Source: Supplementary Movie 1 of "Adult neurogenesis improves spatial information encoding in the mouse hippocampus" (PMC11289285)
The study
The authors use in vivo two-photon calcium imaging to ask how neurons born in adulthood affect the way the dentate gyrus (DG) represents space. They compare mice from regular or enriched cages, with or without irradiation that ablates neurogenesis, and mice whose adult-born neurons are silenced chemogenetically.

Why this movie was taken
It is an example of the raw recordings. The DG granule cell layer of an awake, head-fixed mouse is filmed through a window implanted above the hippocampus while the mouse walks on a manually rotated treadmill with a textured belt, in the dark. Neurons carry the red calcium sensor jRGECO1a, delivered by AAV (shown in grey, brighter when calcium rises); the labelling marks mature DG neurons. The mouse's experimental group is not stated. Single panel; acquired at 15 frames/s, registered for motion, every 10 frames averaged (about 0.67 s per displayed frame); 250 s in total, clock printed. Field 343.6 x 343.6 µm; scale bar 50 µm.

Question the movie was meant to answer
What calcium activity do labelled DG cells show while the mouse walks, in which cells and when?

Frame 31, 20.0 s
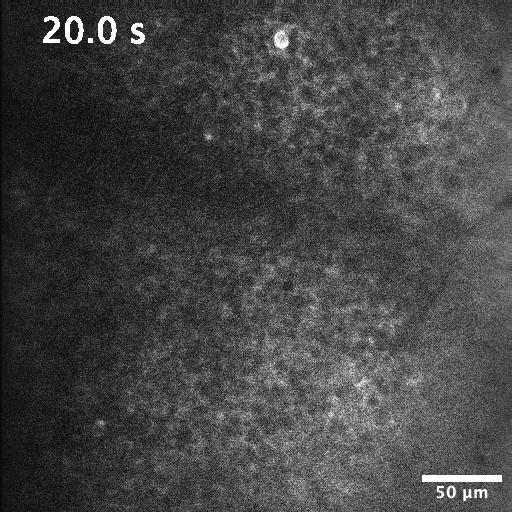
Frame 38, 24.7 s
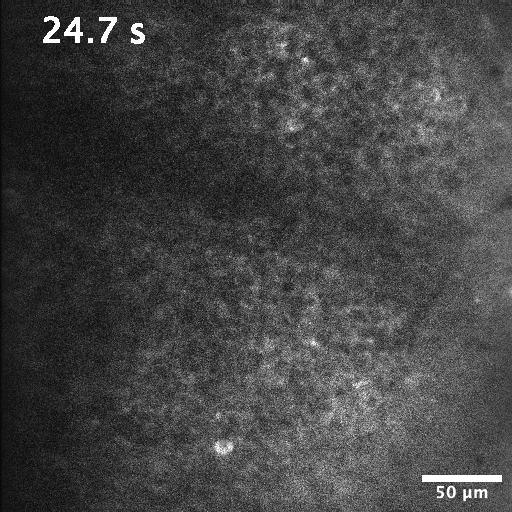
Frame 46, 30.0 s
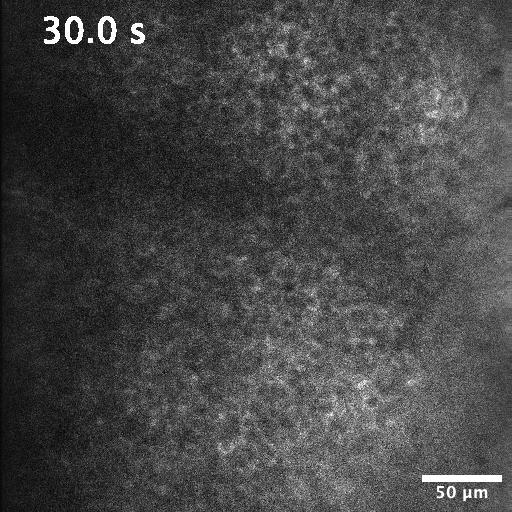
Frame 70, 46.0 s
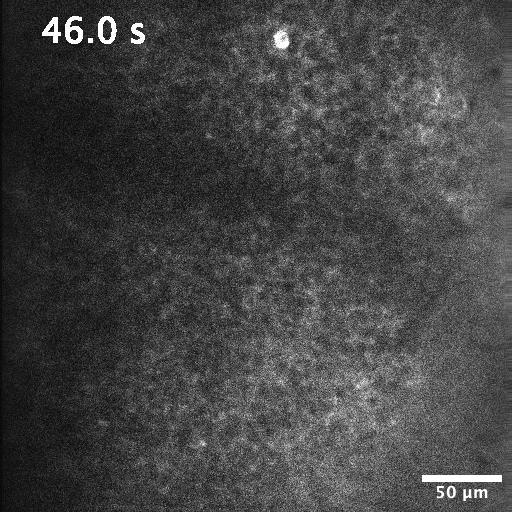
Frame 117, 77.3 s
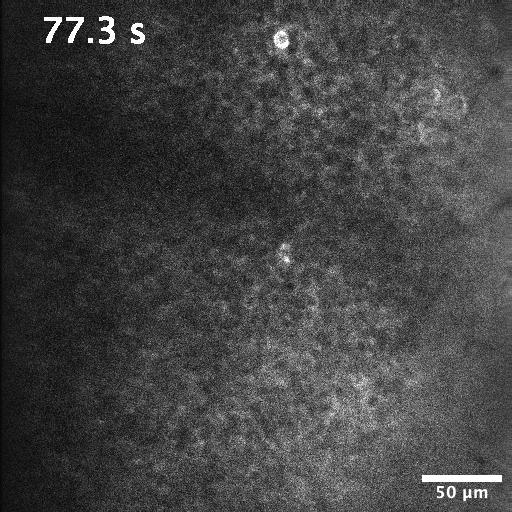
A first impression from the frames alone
The cells active with the dominant cell change between its second and third episodes, while the dominant cell stays. Frames: during the first two episodes (about 20-21 s and 46 s) a small spot is active on the upper patch's border with the dark band. At 78, 108.7 and 142.7 s the border spot appears to be a different one, roughly 25 µm away. The notes treated these as one recurring site. The pair across the band is silent in episodes 1-2 and first active in episode 3. The dominant soma does not move laterally. Inference: the co-active group may have been partly replaced between about 50 and 75 s while its strongest member persisted, as in fast tuning turnover or a change in input. Axial drift that samples different somata is the main rival. If it is not drift, this is turnover within one continuous session.

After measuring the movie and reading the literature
Dentate cells fade and appear between treadmill laps
Over five recurring episodes in one mouse, one dentate gyrus cell lit up every time, while small sites active near it faded, strengthened or switched on at different times rather than being swapped as a group; slow focus drift may explain part of this.

Two tests that this finding needs cannot be run: matching frames to a depth stack and aligning them to belt position. What follows is one mouse, five complete episodes and about 167 s of unique footage.

The first reader proposed that the cells active with one dominant granule cell were exchanged between its second and third episodes. The dominant cell appears in 5 of 5 episodes at a fixed position (its display is partly saturated). The two border spots are separate structures about 27.5 µm apart, and frame 71 shows both. They overlap rather than swap: the outer fades (48, 16, about 7 grey levels), the inner grows (18, 29, 69). Only one of three named structures, the pair below the dark band, switches on mainly between episodes 2 and 3. Counting all 49 sites that peak with the dominant cell in some episode, 15 occur only before the proposed change, 12 only after, and 22 on both sides. That speaks against a group replacement.

The movie's last third replays its first. Pixel noise matches at a lag of 251 frames (0.34, against about 0.007 at unrelated lags). The outer spot's return near 188 s is the same event.

Are the changes biological? Sites return at a fixed phase: 74% of 119 successive appearances fall within 5 frames, against 26% by shuffling. The 30 s period is close to a belt turn, so episodes are probably laps. Strict losses and gains are largest between episodes 1 and 2 and fall afterwards (17/12, 9/6, 8/1, 0/7), and patterns become more alike from the third.

Focus drift is the main rival. Inactive texture drifts steadily to a similarity of 0.942, without a step at 50-75 s, and sites that change most do not lie where tissue changes most. Against my reading, episode pairs with more similar tissue also have more similar activity (rho 0.64, ten non-independent pairs), the outer spot's surroundings were blurred in episode 1, and the pair's window changes slightly at the critical boundary.

The source paper averages tuning over laps. Its Figs 1e and 3a show cells responding on some laps only; Figs 2 and 4 and Supplementary Figs 3 and 4 add nothing lap by lap. Appearance and loss of granule-cell fields within a session is already published (PMC7486408).

My reading: ordinary lap-to-lap variation, 62%; drift as main cause, 28%; coordinated replacement, 5%. The cause is untested.

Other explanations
1. Slow axial drift as the main cause: about 28% overall, higher for A. For: texture falls steadily to 0.942; activity similarity tracks texture similarity over episode pairs (rho = 0.64); tissue at A is blurred in episode 1 and its local similarity is 0.887 over episodes 1-5; the pair's own window has its lowest step at 2-to-3 (0.981; grid median 0.992, 10th percentile 0.982); small spots are sensitive to depth. Against: no global step at 50-75 s, stable dominant cell, no site-by-site link, and tissue around the pair looks alike in episodes 2 and 3 (a check picture). 2. Coordinated replacement at 50-75 s: about 5%. Against: 22 of 49 co-active sites span the proposed change, and the named sites change at different boundaries. 3. Registration error or one displaced structure: under 2% (both spots in frame 71; differently registered replay gives the same traces). 4. Speed, posture or state differences between laps: about 3% as a separate cause, untested. Early settling of the code is a subtype of the preferred explanation, about 20%: strict turnover falls and correlations rise over episodes, but movement was greatest in episode 1 and the excerpt's place in the 9 min session is unknown.

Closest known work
Nearest: PMC7486408 (opened at keyword passages), silicon-probe recording of putative granule cells on a cued treadmill belt. Firing fields emerge and go extinct within sessions; emergence is steep and mostly early (76% before trial 30), extinction follows gradual decline and is mostly late (79% after trial 30). Same: the pair appears steeply and A fades gradually. Differs: here it is calcium imaging, five episodes, and A fades early. What is left as new is only an imaged example of three structures beside a persistent cell; no new principle. PMC9585038 (opened): two-photon granule-cell place-field reliability between runs is limited and lower in the right DG; no individual swap in the passages read. PMC10497831 (opened): similar DG treadmill imaging; place responses largely kept between even and odd laps, and it cites tuning emerging within minutes in novelty. PMC13692002 (opened): granule-cell inhibition alters CA1 drift between, not within, episodes; datasets with visible z-drift excluded. PMC7318612 (not opened, abstract): correction of z-motion artefacts in awake mice.

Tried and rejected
A focus step between episodes 2 and 3: none in global texture or in the leading component of inactive pixels, only gradual drift. A return of the original group late in the movie: replayed footage. First site selection over all 376 frames: it counts the opening twice, so redone on frames 1-250. A single threshold for turnover may count detection noise (silent pixels reach z 5.4 at the 99th and 5.9 at the 99.9th percentile), so strict limits were added; these showed that my earlier statement of similar turnover at every boundary was too broad. A link between local texture change and site change: none. The texture measure does detect a visible case, the registration change and blur after frame 251. Absolute depth and belt position could not be measured.

